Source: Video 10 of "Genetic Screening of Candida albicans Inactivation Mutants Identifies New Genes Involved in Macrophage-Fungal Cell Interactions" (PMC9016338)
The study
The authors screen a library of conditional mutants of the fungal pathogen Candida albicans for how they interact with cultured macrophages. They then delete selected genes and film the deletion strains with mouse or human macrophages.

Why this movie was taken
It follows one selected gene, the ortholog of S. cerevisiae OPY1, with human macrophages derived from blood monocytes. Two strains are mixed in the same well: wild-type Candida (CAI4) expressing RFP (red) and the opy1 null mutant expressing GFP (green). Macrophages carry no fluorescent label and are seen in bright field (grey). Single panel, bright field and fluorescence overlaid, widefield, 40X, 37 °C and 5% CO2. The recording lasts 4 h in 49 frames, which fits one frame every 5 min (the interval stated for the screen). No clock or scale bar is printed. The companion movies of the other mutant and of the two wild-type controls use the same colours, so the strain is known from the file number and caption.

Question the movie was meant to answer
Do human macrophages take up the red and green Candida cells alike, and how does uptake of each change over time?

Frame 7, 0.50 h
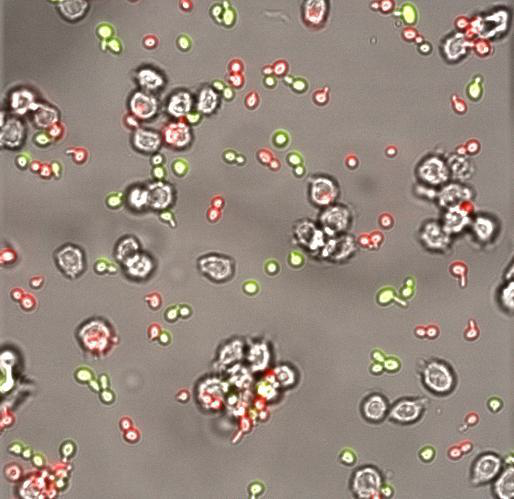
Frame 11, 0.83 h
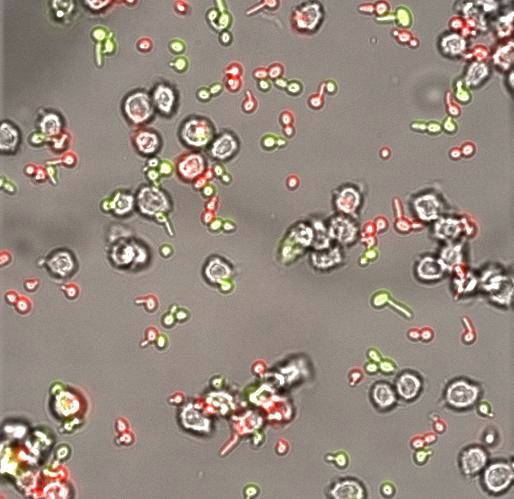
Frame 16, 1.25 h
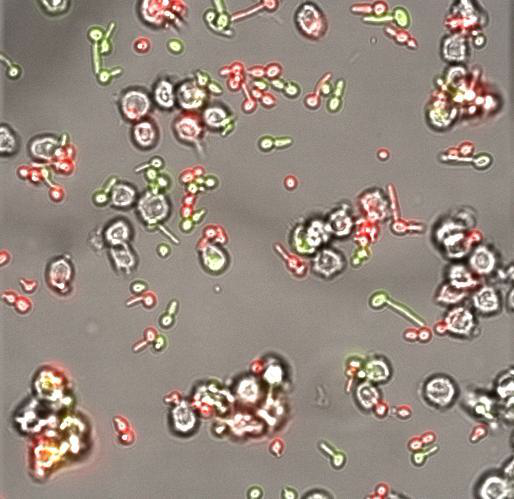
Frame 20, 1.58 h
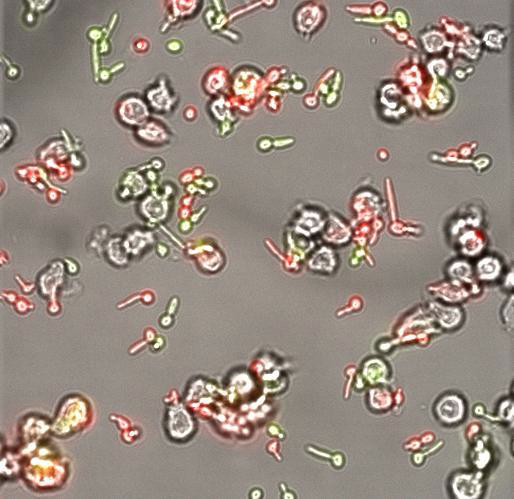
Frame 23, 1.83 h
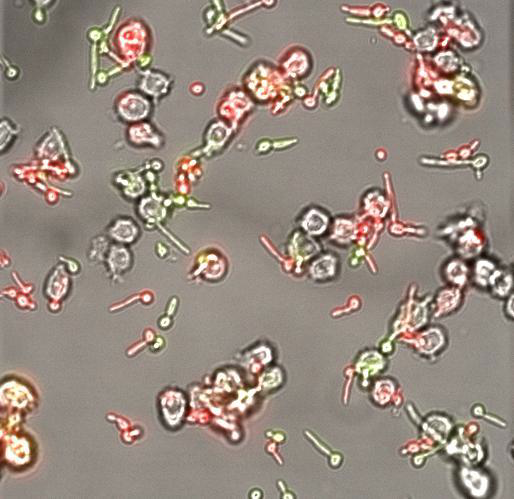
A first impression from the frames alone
Wild-type germ tubes appear to catch drifting mutant cells, forming mixed-strain aggregates before any macrophage arrives. Seen: a free GFP yeast shifts across open space between 0.67 and 0.75 h, and by 0.83 h a GFP yeast sits at the tip of a wild-type germ tube and stays. A GFP doublet moves steadily the same way from 0.83 h and lies beside that pair by 1.25 h. Near the right edge, a GFP cell joins another wild-type/GFP group by 0.83 h, and a GFP germ-tube cell lies against a wild-type pair by 1.00 h and remains for hours. Established: germ tubes carry adhesins that let Candida cells aggregate. Inference: the strains stick to each other, so uptake events are not independent. A macrophage drawn to one strain would meet the other as a passenger, blurring any preference in a mixed well. The notes treat mixed groups only as prey.

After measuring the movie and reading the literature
Mixed Candida contacts occur, not clearly beyond chance
Drifting green Candida cells do come to rest against red ones, but in four recordings such meetings were neither clearly more frequent nor longer lasting than expected without stickiness, and Candida cells adhering to each other is already known.

What the idea needs is missing or came out against it. No well here lacks macrophages or adhesins, and in 3 of 3 independent movies mixed contacts were not in excess.

The named contacts themselves are real. A green yeast free at 0.75 h lies at a wild-type germ-tube tip at 0.83 h and is still there after 2 h; a germinated green doublet settles beside that pair at 1.25 h; a green germ-tube cell stays against a red pair into the third hour. The account needs correcting. The doublet was parked, touched a green cell, left it and only then crossed. Two mixed contacts broke within minutes. A mixed row formed by frame 6, almost without tubes, and in the longest right-edge contact the tube belongs to the green cell. A macrophage was already beside the three-cell chain as it formed.

Counts give no clear sticking. In this movie 15 of 83 lasting arrivals touched the other colour, with 10.9 expected (p=0.12); the best of nine subsets gave p=0.035, uncorrected. Cells with an opposite neighbour remained at the next frame in 10 of 26 cases, against 46 of 173 without (p=0.24). Both lean towards adhesion. Over all four movies, however, persistence is 44 of 135 against 319 of 1040 (p=0.69), and in the other three it is equal. Isolated cells can be equally still. The test would probably catch a twofold excess but not a 1.5-fold one (power 0.91 and 0.47), and its random-landing null is imperfect because strains are patchy.

So contact and stillness are seen; the force behind them is untested. I favour settling with substrate or ordinary cell-cell adhesion, without choosing between them. Capture by wild-type tubes in particular is unlikely.

Passenger uptake is also untested. One chain was drawn into a macrophage cluster, but by at least two macrophages, and engulfment of all three by one is not shown. The opy1 delay appears in mixed wells and in separate wells, so mixing does not create it.

I found no discussion of this in the passages read, Figures 3, 4, 6 or Supplementary Figures 1 and 2. Aggregation between Candida cells through Als proteins is already stated in the literature, and germination strengthens adhesion to plastic.

One by-product deserves notice: Video 11, captioned kre1, is identical to this movie in 49 of 49 frames. Figure 6B matches this field and 6C does not, so Video 11 is probably a wrong upload.

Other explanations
(1) WT germ tubes specifically capture drifting mutants (reader): about 10%. For: one tip contact and p=0.035 in one subset. Against: a mixed row before tubes, yeast-body contacts, the long tube in the right-edge pair belonging to the GFP cell, two broken contacts, no excess in 3 of 3 other movies including the WT-GFP/WT-RFP control.
(2) Pure chance settling with no cell-cell adhesion: about 18%. For: pooled counts and persistence. Against: adhesion between C. albicans cells is established, and the main movie leans the other way.
(3) Image artefact: about 2%. Stage jitter of about 4-7 px before frame 8 was corrected in the tracking, and frames differ from one to the next; contacts last many frames in focus.

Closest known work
Nearest: PMC9130707 (opened by keyword). It states, citing reviews, that Als proteins mediate interaction of C. albicans cells with each other and aggregation between proteins on different cells. Same principle; what differs is that the passages do not film encounters or mix strains.
PMC7595616 (opened by keyword): germination raises adhesion to catheter plastic, the germ tip is suggested as the main adhesive region, floating aggregates form from 180 min. Differs: surface adhesion, in plasma, no macrophages.
PMC3305454 (opened by keyword): no match for clump, cluster or aggregat. PMC4238376 (opened by keyword): only aggregation of phagocytes returned. PMC6308950 not opened (abstract): yeast adhesins and self-interaction.
Left as new: only the individual filmed encounters, with no demonstrated general effect.

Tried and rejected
Against cell-cell sticking: no excess in Videos 4, 5, 12; pooled persistence equal, p=0.69; pooled stayers against visitors in contact 97/788 against 148/1441, p=0.16. Against my chance reading: main-movie odds ratios 1.78 (p=0.10) and 1.73 (p=0.24) and the p=0.035 subset.
Stationary fraction: in frames 6-10 isolated 173/265, mixed 37/50; in frames 11-15, 131/187 and 21/38; no consistent direction, and cores drop out in clusters.
First landing test: 2 observed, 1.8 expected; discarded because it missed named cases. A check thresholds were relaxed to detect them, so it is not blind to the outcome.
The a check null is imperfect: contacts fall below expectation in the other movies even for one-frame visitors, probably because strains are patchy; a true excess could be hidden there. The internal comparisons of a check avoid that null and agree.
A check doublet track merged with its neighbour and was not used.
My first report called the chain's uptake joint; a check narrows that.

